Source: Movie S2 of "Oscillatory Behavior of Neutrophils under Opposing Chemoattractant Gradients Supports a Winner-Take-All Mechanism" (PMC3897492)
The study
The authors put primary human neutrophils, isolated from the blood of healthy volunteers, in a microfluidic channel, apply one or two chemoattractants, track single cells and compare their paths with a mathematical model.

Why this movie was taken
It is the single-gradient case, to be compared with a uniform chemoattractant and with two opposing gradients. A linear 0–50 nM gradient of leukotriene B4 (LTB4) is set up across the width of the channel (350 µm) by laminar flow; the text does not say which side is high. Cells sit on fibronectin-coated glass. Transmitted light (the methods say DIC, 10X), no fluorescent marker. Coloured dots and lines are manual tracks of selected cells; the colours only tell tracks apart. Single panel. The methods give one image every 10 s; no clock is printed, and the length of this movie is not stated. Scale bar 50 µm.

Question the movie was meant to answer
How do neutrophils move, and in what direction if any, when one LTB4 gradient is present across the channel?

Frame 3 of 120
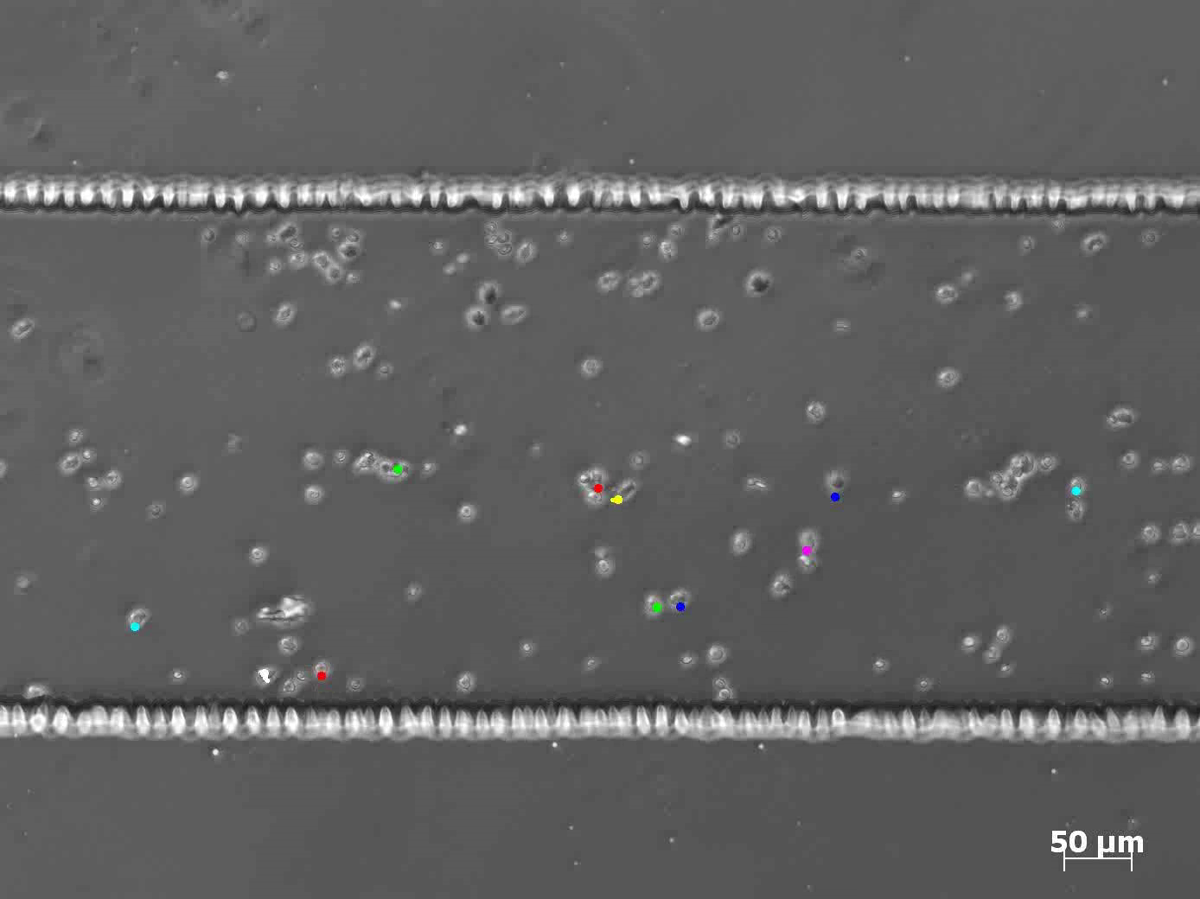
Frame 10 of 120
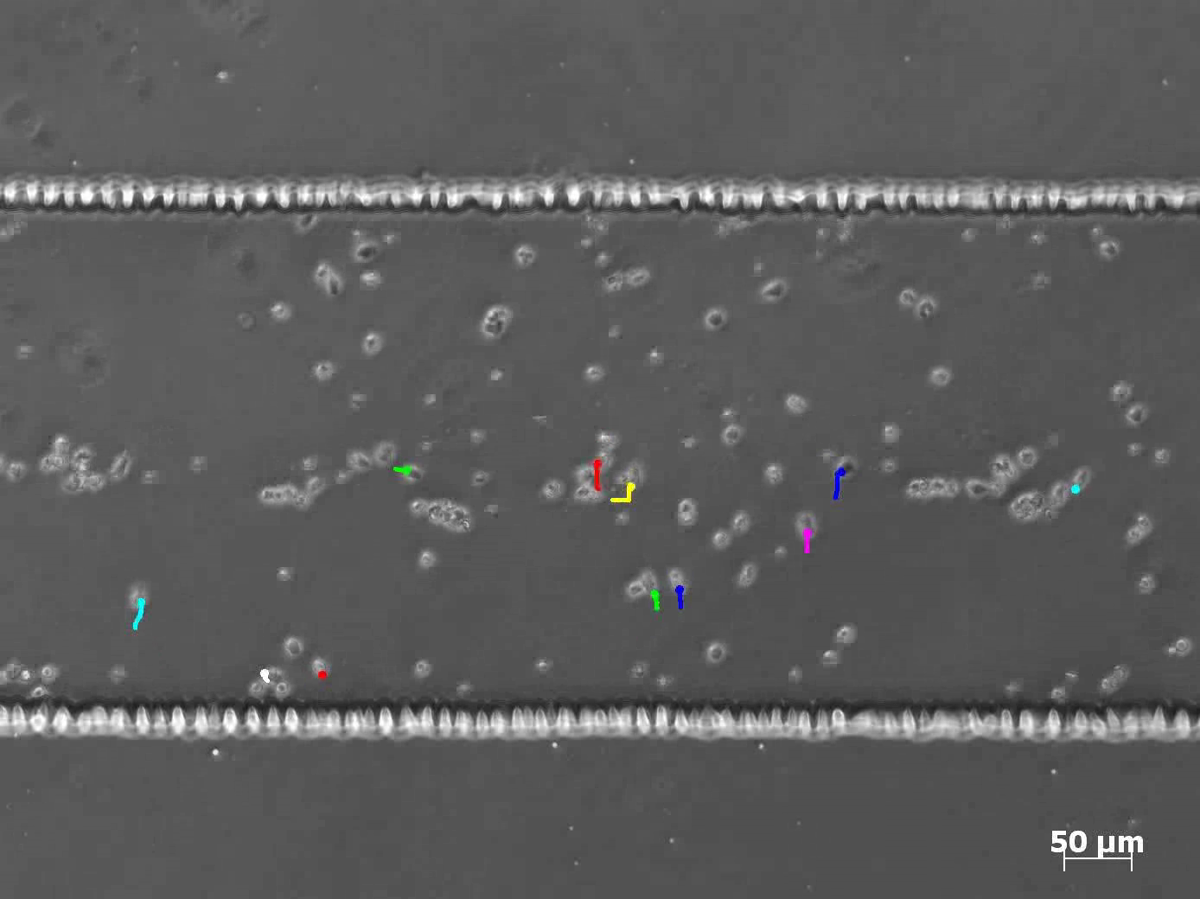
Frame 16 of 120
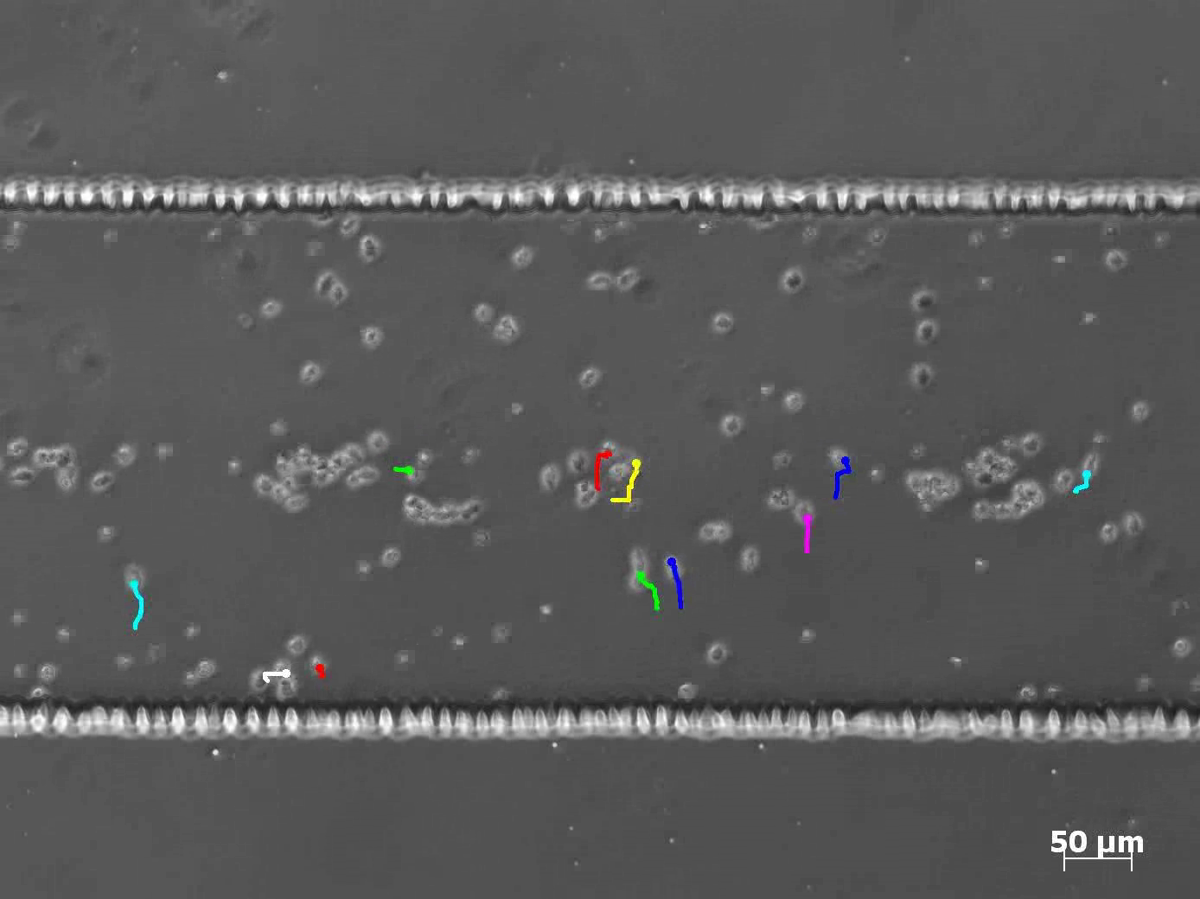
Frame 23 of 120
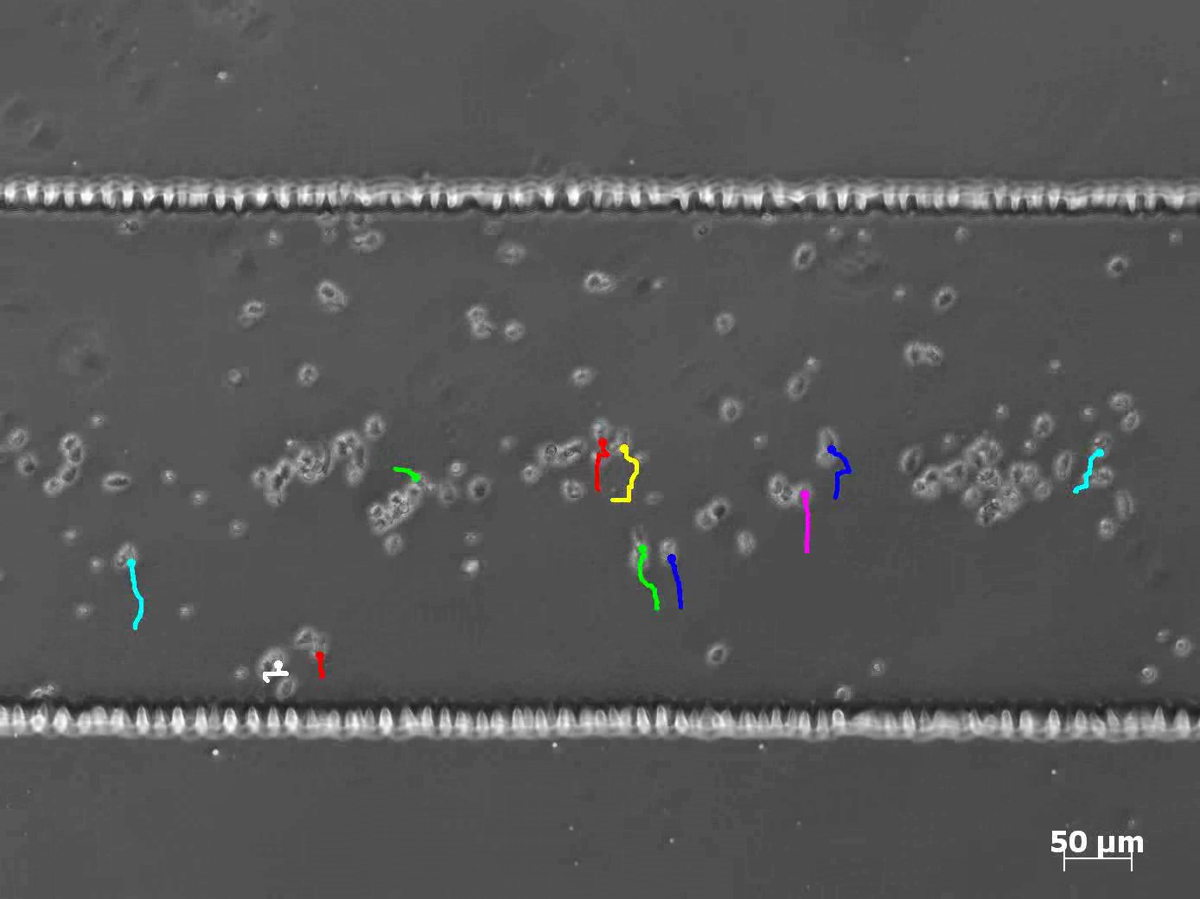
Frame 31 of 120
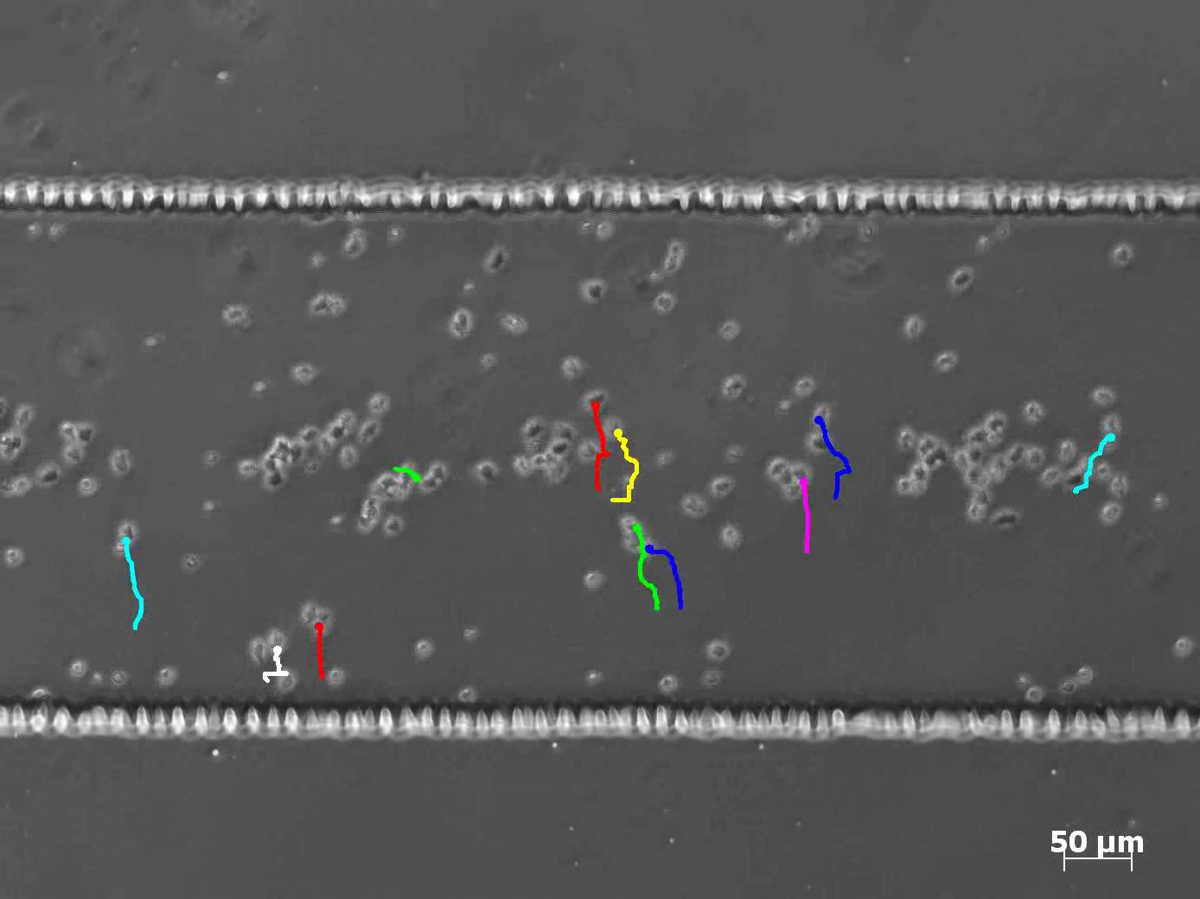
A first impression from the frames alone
Drift along the channel reverses: toward the scale-bar end early, away from it later. Seen: these four cells first step or drift along the channel toward the scale-bar end, then turn and travel the other way. Yellow and right blue turn at about frames 20-28, mid-channel green and right cyan at about frames 42-50. The net displacement used in the summary hides the reversal. Inference: constant drag or a fixed tilt of the gradient cannot produce both legs. Possibly, weakly gripping or clumped cells are first dragged downstream and, once polarised, crawl upstream (flow sensing). A change in flow or in the stream interface, or random turning in few cells, could also explain it.

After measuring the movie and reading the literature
Four cells turn back; the population does not
A few hand-picked human neutrophils first crawl one way along the channel and then the other, but the tracked population shows no such reversal: it starts with no detectable sideways preference and later drifts one way, the same way as in the paper's other two movies.

What cannot be tested comes first: the movies do not show which way the fluid flows, and no run has flow stopped or reversed. Any cause for motion along the channel is therefore inferred.

The neutrophils climb across the channel, as expected for one LTB4 gradient. The first reader saw four tracked cells move along the channel toward the scale bar and then turn back. All 4 of 4 do. Right cyan, right blue and mid-channel green advance 27, 10 and 30 µm, then retreat 115-119 µm. Part of yellow's first step is its marker catching up. The stage did not shift.

The tracked population does not reverse. In frames 1-20, 29 of 54 moving segments already go away from the scale bar, no detectable preference; in frames 81-100, 66 of 88 do. At the four cells' height only 9 of 24 and 11 of 30 go toward the scale bar in the first two ten-frame blocks. Right-then-left and left-then-right tracks are equally common, 15 and 15 of 87, or 3 and 4 of 38 when begun early and split in half. The four turn at scattered times, and while green and cyan still moved right, 59 of 75 neighbouring segments moved left. They look like crawling cells. Random turning, a growing one-way bias and selection of cells that began rightward are enough.

Some results lean the other way. A looser early sample split 10 and 10, and mean motion in frames 1-10 was slightly rightward, within error. The drift weakens again late, especially mid-channel. Movie S3 has more right-then-left than left-then-right tracks by peak excursion, 15 and 6, though 5 and 5 by half-track.

The one-way drift itself appears in 2 of 2 other movies, including uniform LTB4 (37 of 43 segments in the last block), so the gradient is not needed for it. Its build-up appears in S3 but not S1. Flow is the likely cause; a tilt of the device is not excluded. Passing cells gave no flow direction.

The paper draws similar bent tracks in Figure 3B but quantifies only motion across the channel (Figures 1, 4, 6). A review already says shear moves neutrophils along such channels; another reports downstream crawling on ICAM-1 unless Mac-1 is blocked. What remains is a time course of unknown flow sign. Upstream crawling would be unusual; I give it 12%. The reversal is ordinary.

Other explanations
1. Weak or clumped cells dragged downstream, then crawling upstream: about 5%. For: sign pattern in 4 of 4 named cells; S3 has 15 right-then-left against 6. Against: no significant early rightward mean, crawling shape, scattered turns. A single/clumped split was not made quantitatively.
2. Change of flow or stream interface: about 5%. Against: unsynchronised turns, neighbours going the other way. Flow was not measured.
3. Stage drift: excluded.
4. Marker placement: part of yellow's first step only.
5. Cells leaving a clump scatter in all directions, so right-edge cells start right: plausible for green, about 15%, compatible with the main explanation.
6. Meaning of the one-way drift: downstream bias about 60%, upstream crawling about 30%, tilt or other about 10%; from literature, not from pixels. Triplets of passing cells showed no sign (main, |v| 12-400 px: 39 negative, 43 positive).

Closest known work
Nearest: PMC7158383 (opened at passages), a review stating that in flow-based gradient devices shear moves neutrophils along the channel, perpendicular to chemotaxis. Same: cell, device class, axis. Left over: a time course of the drift in one movie, with unknown flow direction.
PMC10651737 (opened): neutrophils go downstream on ICAM-1, upstream when Mac-1 is blocked. Differs: ICAM-1, flow direction known, no transverse gradient.
PMC6527389 (abstract only): T cells go upstream, then more random.
PMC6279920 (abstract only): neutrophil mechanosignalling under flow.

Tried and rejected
A first run gave no output; a second cut off the upper channel and included the wall, redone in a check. Flow direction from transient displacements: no peak beyond slow movers. Triplets: first contaminated near walls, then no sign; S1 hits sit near the lower wall. Small slips (32 left, 11 right in S2) and side of new arrivals (195 left, 136 right) lean left but are confounded by leftward crawling. Paired early/late test: only 16 tracks, several near-stationary or by walls. Colour-following failed where tracks overlap (late yellow, mid red, lower green and blue), so their long legs are not quoted. Red moving right along the top wall: one cell, against the drift; only 4 wall tracks then, moving both ways.

